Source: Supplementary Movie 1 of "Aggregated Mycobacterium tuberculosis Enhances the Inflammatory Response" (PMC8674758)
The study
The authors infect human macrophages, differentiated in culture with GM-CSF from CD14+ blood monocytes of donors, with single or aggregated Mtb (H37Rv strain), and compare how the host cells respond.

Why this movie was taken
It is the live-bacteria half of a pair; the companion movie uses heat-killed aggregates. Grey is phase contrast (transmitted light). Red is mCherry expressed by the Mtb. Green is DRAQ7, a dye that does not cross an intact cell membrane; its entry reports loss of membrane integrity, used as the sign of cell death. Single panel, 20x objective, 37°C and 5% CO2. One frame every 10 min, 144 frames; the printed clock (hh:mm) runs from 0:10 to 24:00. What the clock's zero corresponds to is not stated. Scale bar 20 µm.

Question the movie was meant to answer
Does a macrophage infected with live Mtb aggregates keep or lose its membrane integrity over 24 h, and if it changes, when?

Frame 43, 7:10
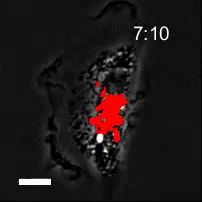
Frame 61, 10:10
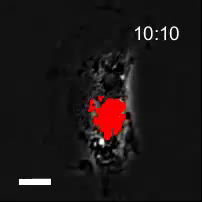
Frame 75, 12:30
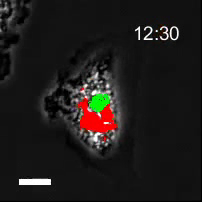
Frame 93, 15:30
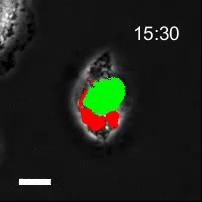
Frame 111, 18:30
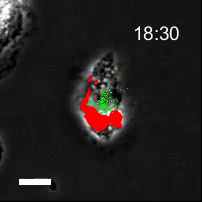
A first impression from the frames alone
The DRAQ7-positive macrophage keeps moving for about 2 h before it finally collapses. DRAQ7 first specks the nucleus at about 11:50 and nearly fills it by 12:30. Yet the cell carries a large folded protrusion at 12:20-12:30, has withdrawn it by 13:00, narrows at 13:40 and (earlier note) protrudes again at 14:00. Its bright granules vanish and movement stops only at 14:20-14:30. Earlier work (PMC5319838, cited in the notes) found that movement usually stops as dye enters. Inference: a small or partly repaired leak admits the dye while enough ATP, ions and cortex remain for actomyosin work, and a second event then ends the cell. If common, a DRAQ7-positive call would include cells that are still active and perhaps rescuable. The alternative is passive collapse and blebbing after death, but protrusion followed by orderly withdrawal and narrowing argues against it.

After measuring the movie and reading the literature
Infected macrophage keeps reshaping after death dye enters
In the one cell filmed, a human macrophage carrying clumps of tuberculosis bacteria kept changing shape, at a reduced rate, for about two and a half hours after a "dead-cell" dye reached its nucleus, and went still only around a second, larger change in the cell.

What is missing comes first. This is one cell (1 of 1 that can be tested), sampled every 10 min, with no ATP, calcium, cytosolic-protein or actomyosin readout and with dye shown only as a flat overlay. Mechanism is untested.

A macrophage loaded with live Mtb aggregates crawls and ruffles for almost twelve hours. DRAQ7, a dye excluded by an intact membrane, appears as specks in its dark nuclear hole at 11:50 and reaches nuclear size by 12:30, after 70 frames with no green in the cell. By the paper's criterion the cell is dead.

It is not still. A folded sheet at the left margin reaches out from 43 to 57 px (about 9 µm) between 12:00 and 12:30, swings to the upper left and withdraws by 12:50-13:00; the body then narrows. My earlier, larger figure came from a mask that missed a faint existing lamella, and the sheet never exceeds the cell's reach at 11:20. Three measures agree on the course: registered texture correlation 0.38 before dye, 0.52-0.81 after it, 0.96 at 14:30; footprint change falls in steps; overlap of the bacterial-mass outline is 0.68, then 0.79-0.80, then 0.90. So movement slows at dye entry and nearly stops about two and a half hours later. A quiet living cell in the heat-killed movie can match the late values (correlation up to 0.97, overlap up to 0.90), so only the sustained change within this cell counts.

Near-arrest accompanies a second event: from 14:10 bright granules fade, the footprint drops and green leaves its 224-300 px plateau for 1411 px by 16:10. Another cell in Figure 4A also shows small, then large green.

I favour two-stage necrosis: an early leak in a cell running down, then lysis. That the reshaping is active is inferred; repair and rescuability have no support. Passive recoil of an energy-dead cell remains a serious rival at about 25%.

The source paper counts DRAQ7-positive cells at 24 h and does not mention the interval. The nearest paper, from the same group, reports typically immediate loss of integrity at death, with dye and arrest superimposed in its example (PMC5319838). Others give immediate arrest (PMC5682879) or arrest before slow influx in Mtb necrosis (PMC7210277); reversible dye-permeable stages are known for gasdermin (PMC12501301). What remains new is one example in a different order, worth checking in raw intensity data from many cells.

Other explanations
1. Passive recoil/dewetting of an energy-dead cell (about 25%, raised after). For: slowing and rounding begin with dye; net shrinkage; smaller extension than first measured. Against: extension, folding and sideways swing before withdrawal, and about 2 h of continuing change with a further fall at the second event.
2. Display threshold (about 7% as whole explanation; certain as caveat). A trace of dye is painted as full green, so a normalised-intensity rule might time entry at 14:20. This would not remove the seen interval but could reconcile it with earlier work.
3. Green from elsewhere or bleed-through (about 3%). Against: begins in the nuclear hole and follows it; 0 px for 70 frames; the bright floating cell at 19:40 is not painted green. A floating object at 8:10 is partly green, which may be dye or saturation, and is outside this cell.
4. Apoptosis then secondary necrosis: dye arrives near the start of rounding and no apoptotic blebbing is seen. Extracellular-trap-like death is not excluded for stage two.

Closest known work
Nearest: PMC5319838 (opened), same group and same design. Mtb-killed macrophages typically lose integrity immediately; dye and arrest times superimposed in the example; median and IQR plotted for n = 119 (values not in the text I read, so a minority with this interval is not excluded). Cisplatin cells stop before dye. Differs: no motion after dye reported in passages read.
PMC7210277 (opened): Mtb in THP-1; pyroptosis = rapid influx; necrosis = migration stops BEFORE slower influx, the opposite order; ESCRT repair of Mtb membrane damage.
PMC5682879 (opened): permeability and lysis separate, but movement stops immediately on dye entry and lysis follows in minutes.
PMC12501301 (opened): gasdermin permeability of <=2 h reversible and viable; closest to dye-positive but not dead; no Mtb.
PMC6294780 (opened), PMC5350509 (opened), PMC3666134 (opened), PMC5483443 (opened, a check, no live-imaging match): related death settings, no such timing in passages read.
PMC8748731 (abstract only): gasdermin pores open and close.
Left as new: one Mtb-infected primary human macrophage still reshaping ~2.5 h after first visible dye.

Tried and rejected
My first extension figure (30 to 55 px) was inflated because the mask missed a faint lamella; replaced by 43 to 57 px. The eLife-style 20x20 unregistered box stays noisy from stage jitter until frame 90. Absolute correlation cut-offs rejected because the living heat-killed cell reaches 0.97. Pre-dye footprint change is overstated since thin lamellae flicker at threshold. The lowest threshold (2.5) in a check is noisy after frame 78 and was not used. Searches found no direct precedent, but keyword search is limited.

